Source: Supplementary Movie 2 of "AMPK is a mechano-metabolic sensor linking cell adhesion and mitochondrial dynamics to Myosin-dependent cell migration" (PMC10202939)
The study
The authors compare cancer cell lines that migrate in different ways in collagen I, and test how adhesion, forces on the matrix, energy metabolism and the myosin cytoskeleton relate to each other.

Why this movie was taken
It is part of the basic description of how a cell loads the surrounding matrix, using a custom fibre-tracking algorithm without beads. One HT1080 human fibrosarcoma cell, no drug treatment mentioned, is embedded in a 3D collagen I gel. Green is LifeAct-GFP (F-actin). Red appears to be the collagen fibres, imaged by reflected light (the colour is not stated for this movie; they are grey in Movie 1). White arrows are the stress vectors associated with the matrix displacement in Movie 1. Single panel, 3D rendering with a red grid and an axis marker; a small label appears to read 1 unit = 11.15 µm. The methods give confocal stacks 30 µm thick, 1 µm steps, every 2 min; no clock is printed, so the time per movie frame is unsure.

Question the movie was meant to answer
Where around the cell do the vectors appear, how large are they and which way do they point, and does this change over time?

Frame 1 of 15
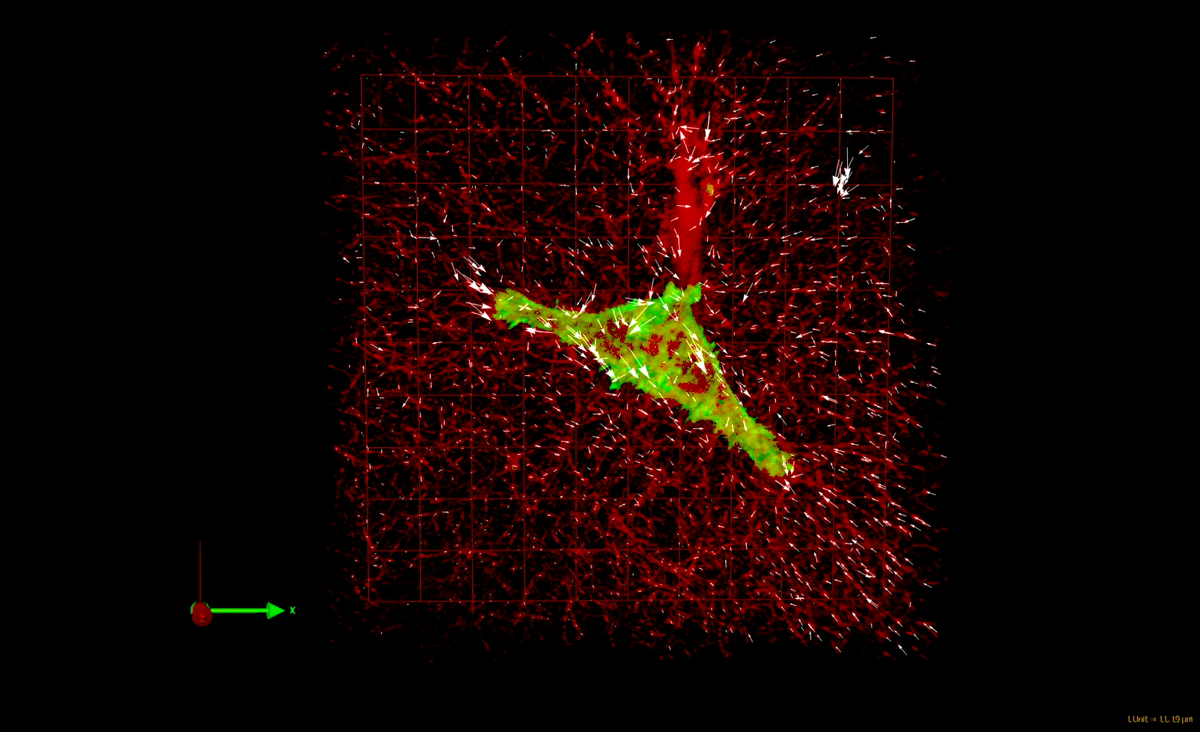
This HT1080 fibrosarcoma cell is embedded in collagen I fibres that serve as both its foothold and its force sensor. In such mesenchymal cells, actin polymerisation extends protrusions, integrin adhesions couple F-actin to collagen, and myosin II contractility pulls the fibres inward. Fibre tracking turns that displacement into stress vectors, so the movie can test whether loading is concentrated at particular protrusions and whether it persists or shifts.

The cell is already spread and polarised. LifeAct marks two long, opposed arms and an angular body with short, actin-rich spikes, spanning roughly 70 µm if the scale label applies to the grid. Large vectors at the tip of one arm point toward the body. Beyond the other arm, a broad field of smaller vectors points mostly back toward the cell, so the two ends appear to pull against each other as a contractile dipole. Strong vectors along the body run mainly toward the second arm, so the load is not symmetric.

From the third, actin-rich corner extends a dense collagen band, probably fibres bundled by earlier pulling or a trail left by the cell; one frame cannot separate these. Vectors there are mixed in direction. The isolated cluster of large vectors far from the cell may be a tracking error or an unseen source of force.

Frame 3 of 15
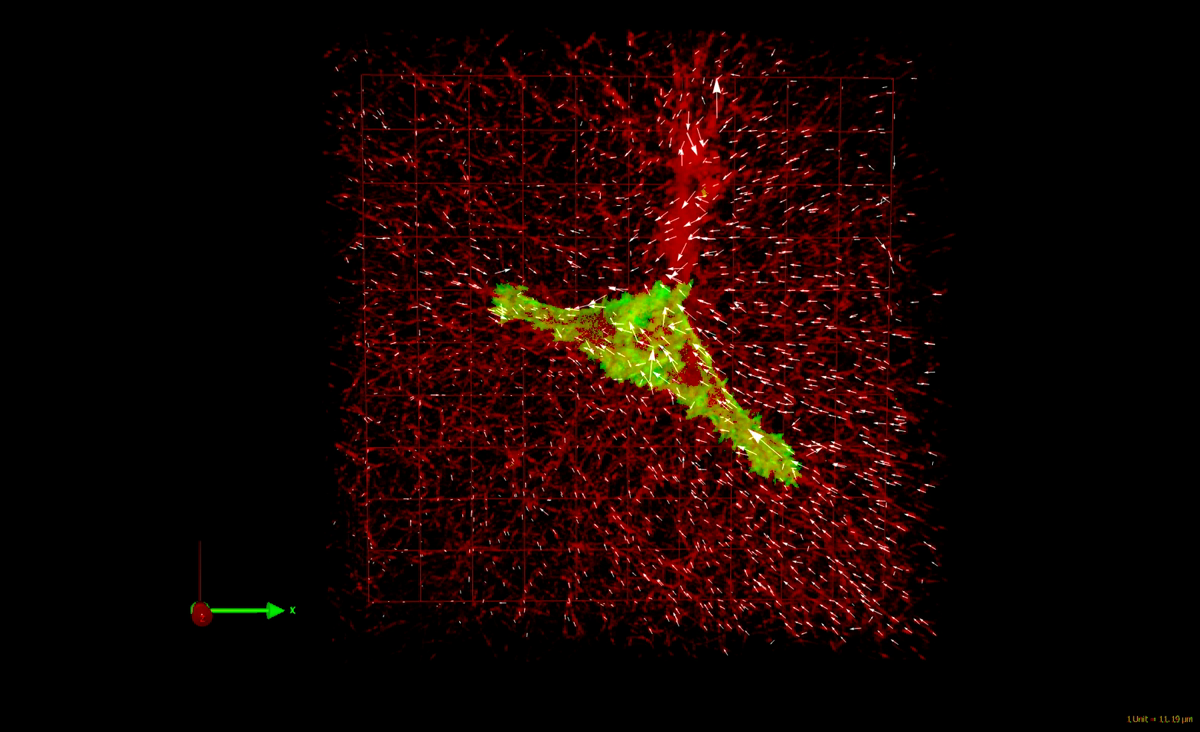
The cell shifts its loading from the first arm to the side of the second arm. The large vectors at the first arm's tip have shrunk, while beyond the second arm and along that flank a broader, more coherent field now points toward the cell, with one large vector near the second tip aimed at the body. That tip has advanced about 2-3 µm, so its adhesions probably pull collagen inward while actin polymerisation extends the arm.

Vectors over the body have reversed toward the first arm, so the direction I described earlier was transient. If vectors reflect displacement between successive frames, this could mean recoil rather than reversed force. The third corner and nearby collagen band shift together toward the first arm, suggesting mechanical coupling. Gel drift could contribute, but the weaker, less aligned vectors on the opposite side argue against drift alone.

The isolated distant cluster has vanished, which favours a tracking error.

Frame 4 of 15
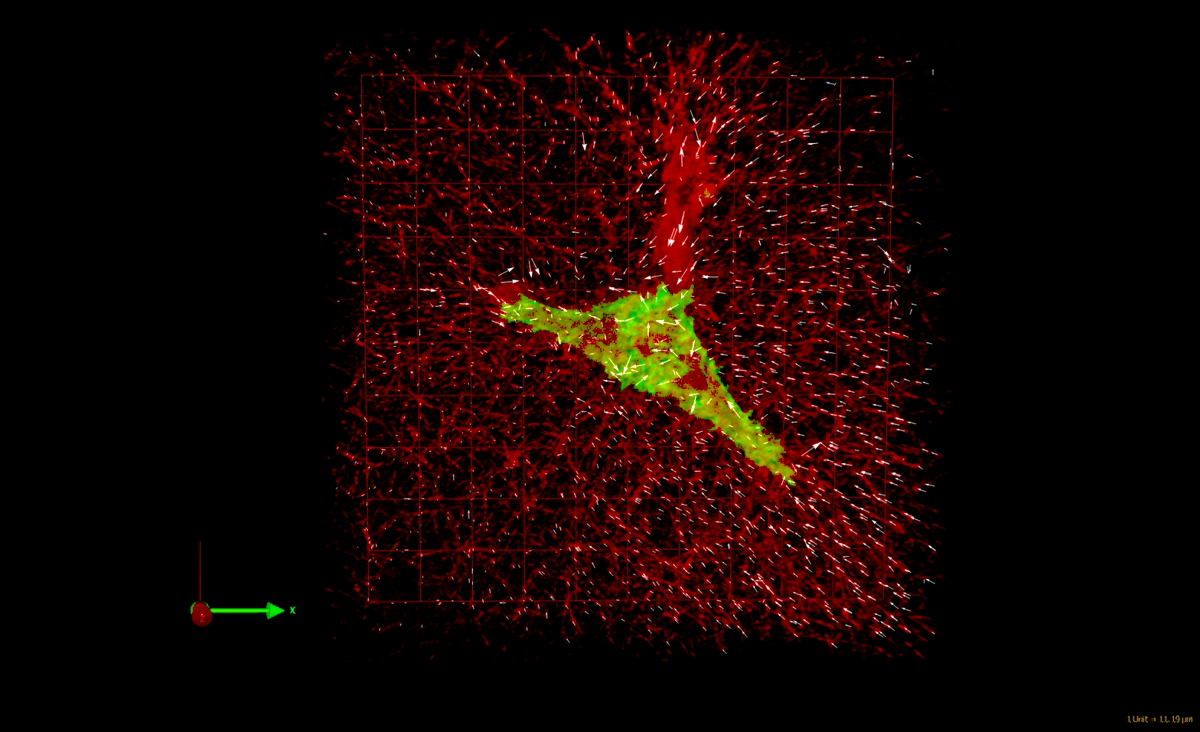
The cell narrows both arms and partly withdraws the first one, while it draws in collagen beyond the second arm. The first arm's tip moves back about 2-3 µm and loses its blunt end, exposing a dense, reflective patch just ahead of it. This is probably collagen gathered by earlier traction and left behind as adhesions released or slipped; a thin part of the arm that reflects light but carries little LifeAct is also possible.

The second arm keeps nearly the same reach but tapers to a point, so its earlier advance has not continued. Its large inward vector is gone and one near the tip now points outward, consistent with local release, though a single vector could be a tracking error. The wider field still points toward the cell, and the fibres themselves support it: on the second-arm side they move in by nearly 1 µm from the previous frame, while those on the first-arm side do not follow. That convergence is better explained by cell traction than by gel drift, which adds only a part.

Body vectors are smaller and more mixed. In the collagen band, those nearest the third corner now run more directly toward it, suggesting continued pulling there.

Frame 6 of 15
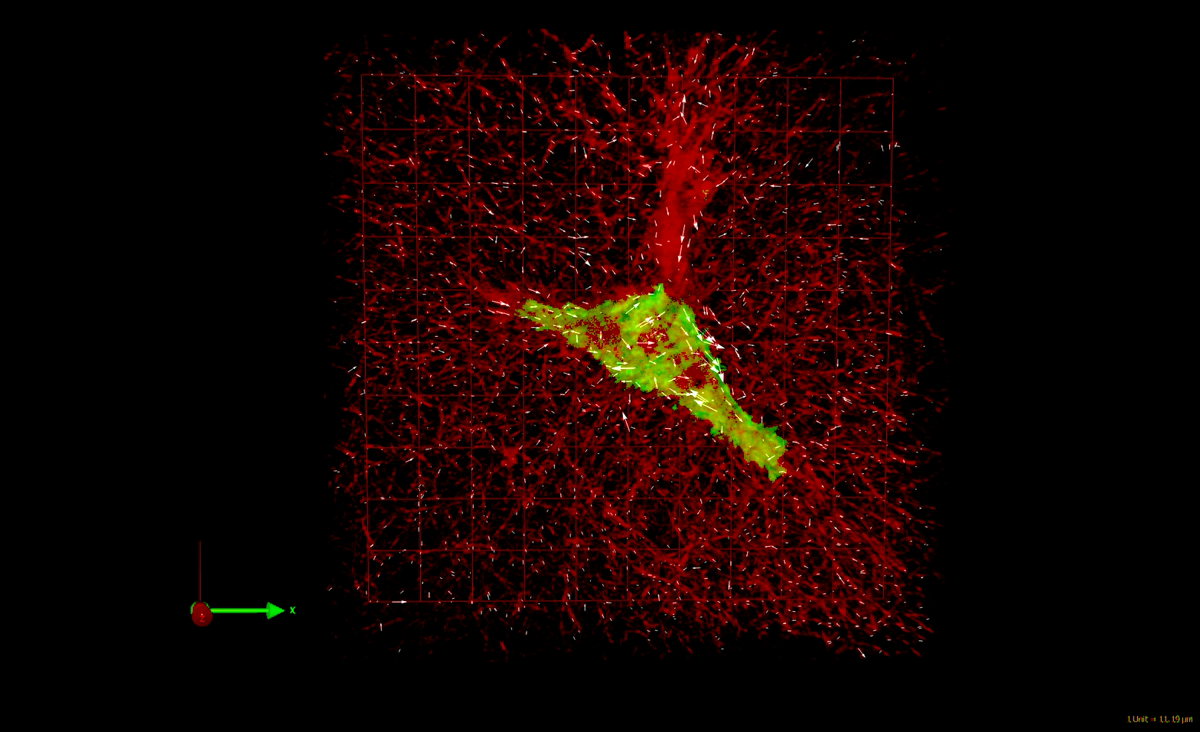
The cell shortens at both ends in sequence, and the wide vector field beyond the second arm surges and then collapses. The second arm retracts first, by roughly 4-6 µm, yet the fibres just ahead of its tip move inward by only about 0.4 µm. The arm therefore mostly slides back past its collagen, as actomyosin contraction with slipping or releasing adhesions would produce, rather than carrying the attached fibres with it. Its tip then regains much of its reach with a blunter end, while the first arm shortens by about 4 µm, leaving its dense patch farther ahead, again as expected if adhesions there release or slip.

Most of the inward fibre movement came before this retraction, so the surge of vectors along the flank probably averages movement over several time points instead of marking a new pull. Far vectors are now small and scattered, with no matching outward field. The fibres have largely stopped converging rather than sprung back, so tension may persist.

The largest vectors now lie on the body and flank, with opposing directions, suggesting local rearrangement. Near the third corner, which has narrowed to a point, a few still point cellward.

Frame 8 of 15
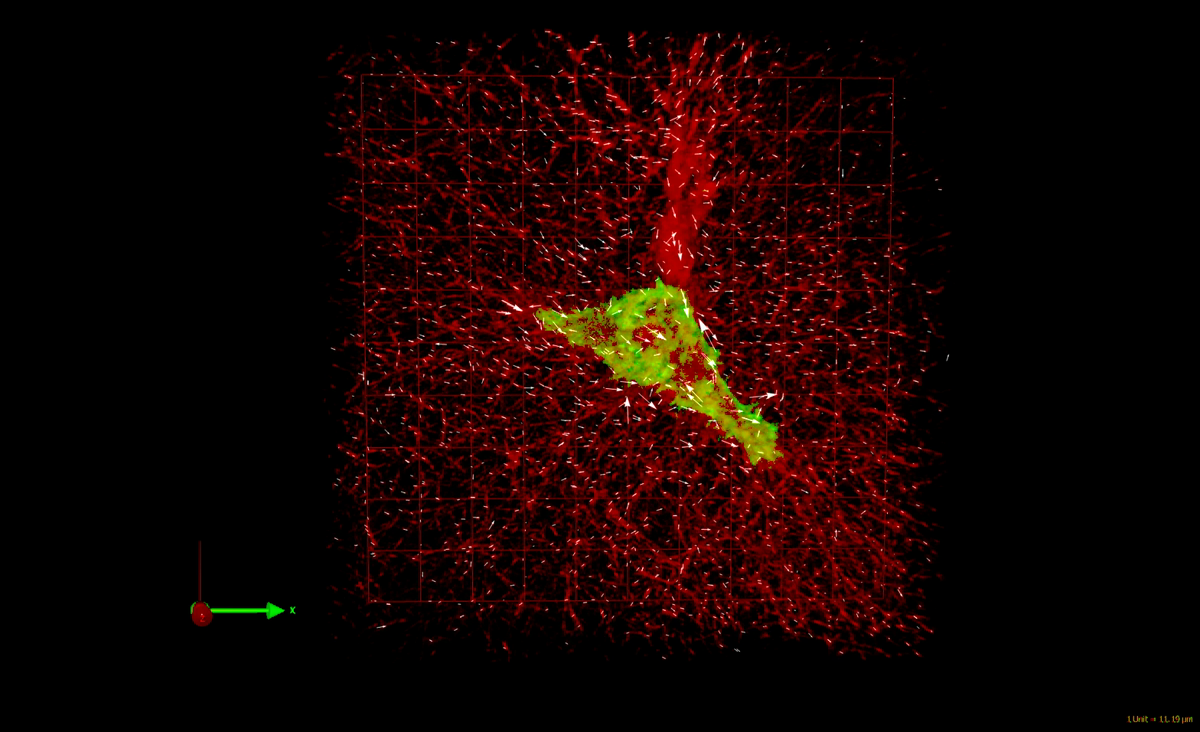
The cell shortens at both ends together and then holds. Both tips withdraw by about 3-4 µm in the first half of the interval and barely move in the second, and the first arm narrows again. Actomyosin contraction with partial adhesion release would explain this, with the second arm's earlier regrowth lost. The dense patch ahead of the first arm loses about half of its excess brightness as the tip leaves it, so much of that material relaxes, disperses or is withdrawn with the arm, and only a weaker trace stays.

Near the third corner, vectors along the collagen band briefly point away from the cell, then back toward it. Slackening and renewed pull on an elastic bundle could do this, but the whole gel shifts to and fro by about half a micrometre over the same frames, so the reversal is not secure. The corner itself broadens beneath the band. A large inward vector ahead of the first tip suggests that this arm still moves some collagen, so its adhesions have probably not all let go.

The new small vectors spread far from the cell and are notably parallel on the first-arm side, pointing toward the second-arm side. The gel as a whole moves that way, so drift or a registration shift accounts for most of them. The larger vector at the first tip stands out from that background and is better evidence for cell traction.

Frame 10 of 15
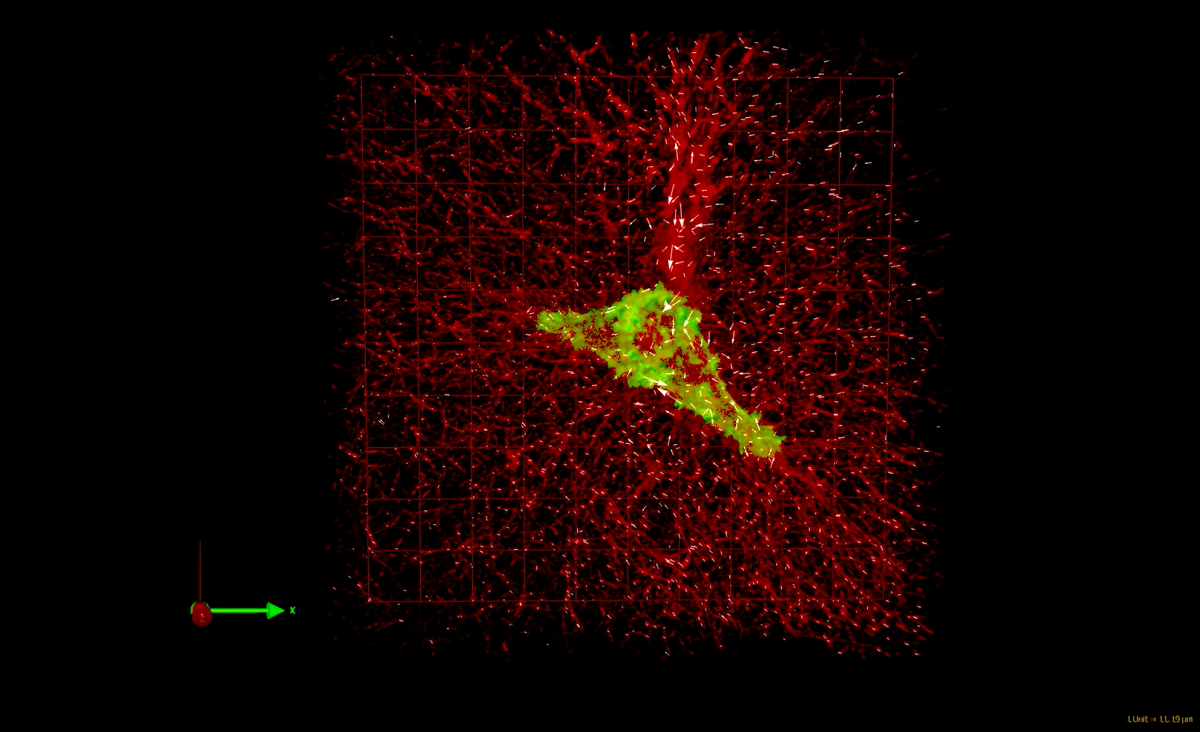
The cell stops shortening and shifts its collagen pull from the first arm to the third corner. Both arms nearly hold their reach, the first with a blunter tip and the second with a reshaped end, so protrusion and adhesion probably now balance contraction. Inward vectors persist ahead of the first tip after the broad parallel field fades, supporting local traction there; then they too disappear. With no outward recoil, those fibres have probably stopped moving, though they may remain under tension.

The largest vectors near the third corner now run along the collagen band toward the cell, while a few farther out point away. The near end may therefore be stretching away from the rest of the bundle. The corner first rounds, then regains a short, actin-rich point as this pull strengthens, consistent with renewed adhesion and actomyosin contraction. The band looks fainter, but a change in depth could explain that. Small vectors on the second-arm side of the band point mostly toward it or the cell, suggesting lateral recruitment or residual drift.

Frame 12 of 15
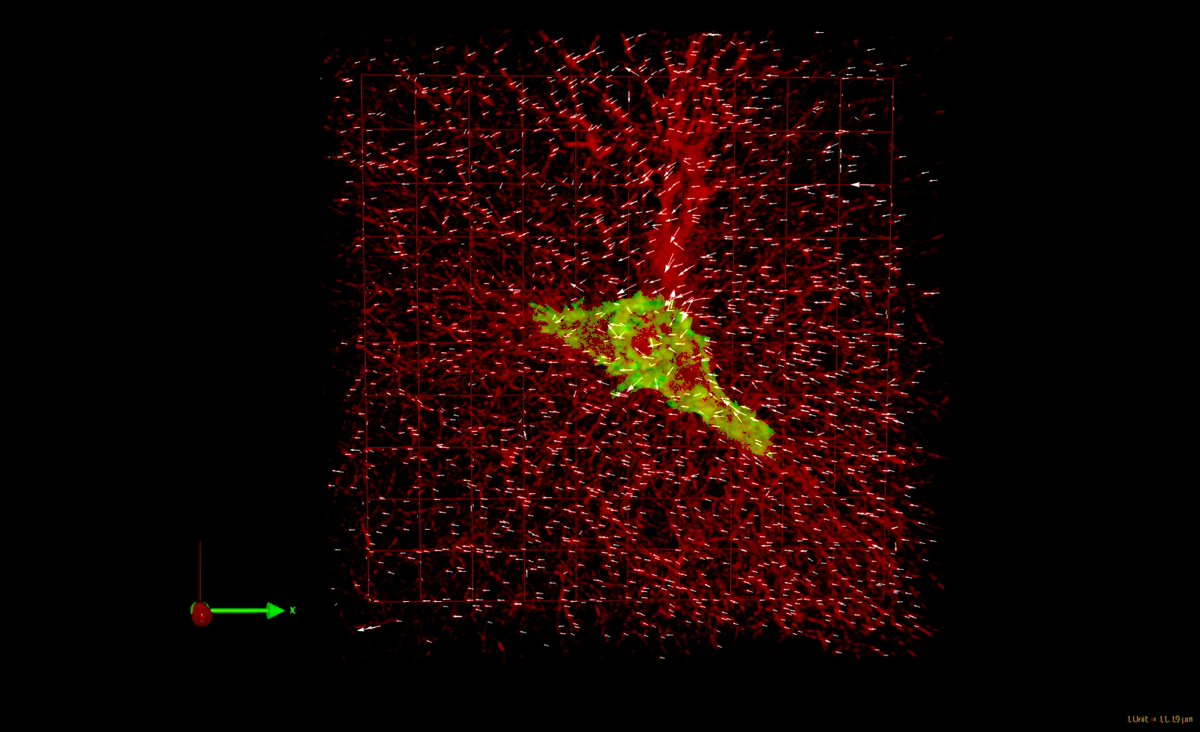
The cell keeps pulling on the collagen band at its third corner while the whole gel slides past. At first, vectors on the band side and second-arm side converge on the cell, with the largest on the band's near end, as actomyosin traction would produce. The field then becomes almost parallel everywhere, so on the first-arm side it points away from the cell. Fibres on both sides of the cell do move the same way, by about 1 µm in total over the interval, so drift or misregistration dominates here. This differs from the broad fields seen at the start, when opposite sides converged.

A smaller pull remains beneath the drift: relative to the rest of the gel, fibres on the band side still move toward the cell by about 0.7 µm in the second half of the interval. Larger vectors angled along the near band agree with this. The corner has lost its actin-rich point, so that protrusion was brief.

The first tip advances by about 2 µm, roughly half of it drift, so a small real extension is likely. The second tip draws back and then partly recovers, ending almost where it began relative to the gel. New thin actin-rich spikes on the first arm and the body's flank opposite the band are real shape changes, probably fresh actin polymerisation probing nearby fibres.

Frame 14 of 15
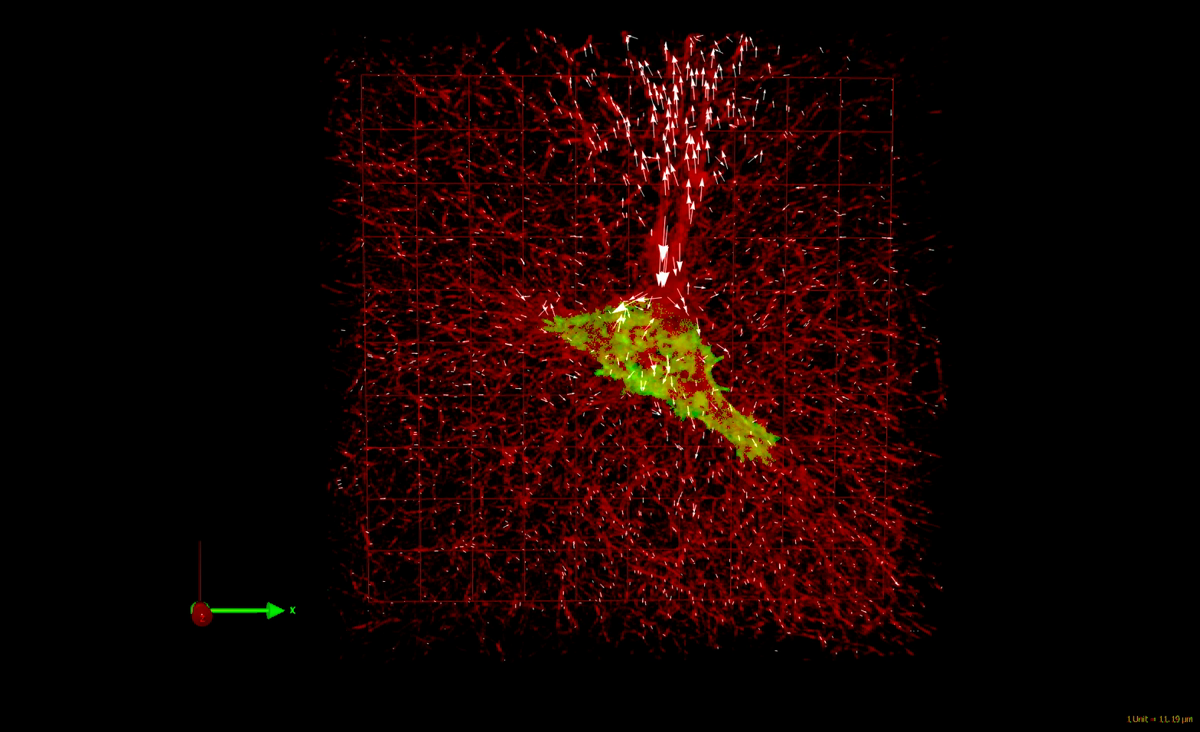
The collagen band at the third corner begins to pull apart along its length, and the cell recoils from it. The vectors first oppose each other while the drift-like parallel field is still fading, with the near end pointing toward the cell and parts of the far end pointing away; the fibres there have hardly moved yet. The far fibres then move outward by about 2.4 µm in one step, with vectors following the fanned-out fibres. The near-half vectors are large and cellward, but fibres right beside the cell shift little, so most of the clear separation comes from the far half. Simple pulling would draw the far fibres inward too, so a tensioned bundle has probably lost load somewhere along it, through fibres sliding, uncrosslinking or partly tearing. The band frays into thinner strands that still look continuous, so complete rupture is not shown, and a pull from outside the field is possible.

The cell moves about 2 µm away from the band. Its corner retracts by a similar amount, leaving collagen exposed, body vectors point away from the band and the first tip moves back about 3 µm, while the second arm nearly holds, probably as an anchor. Most of the gel is quiet, so drift cannot explain this. Small spikes on the body's second-arm flank could be retraction fibres or new actin protrusions.

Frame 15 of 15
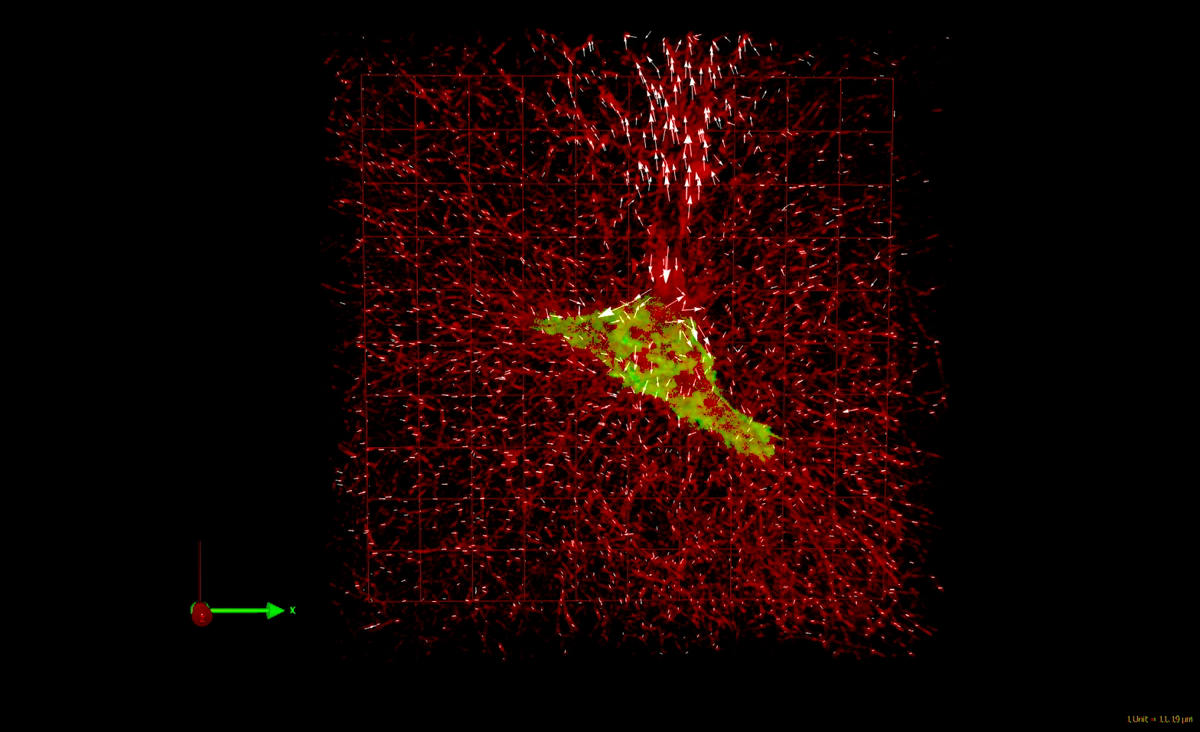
The collagen band keeps separating along its length, but more slowly, and the cell stops recoiling. The far fibres move outward by another 1.5 µm or so, vectors on the two halves still point in opposite directions but are shorter and fewer, and the collagen between them is clearly thinner, with little more than one strand left across the gap. This fits a bundle losing its remaining load through fibre sliding or partial tearing, though a pull from outside the field remains possible.

At the third corner, the near-end vectors now divide along both sides of the cell, as if released fibres were spreading around it while still attached. Body vectors still point away from the band, but the corner holds its place, and the first tip regains about 2 µm, probably through renewed protrusion against surviving adhesions. The second arm nearly holds again, consistent with an anchor. The flank spikes have vanished, so they were brief, whichever kind they were.

Small vectors in the wider gel tend to point inward from both sides, which would fit weak contraction, but between these last two frames fibres on both sides shift mainly the same way, so drift contributes again. Loading thus moved among the arms and corner, with the largest late displacements along the aligned collagen.

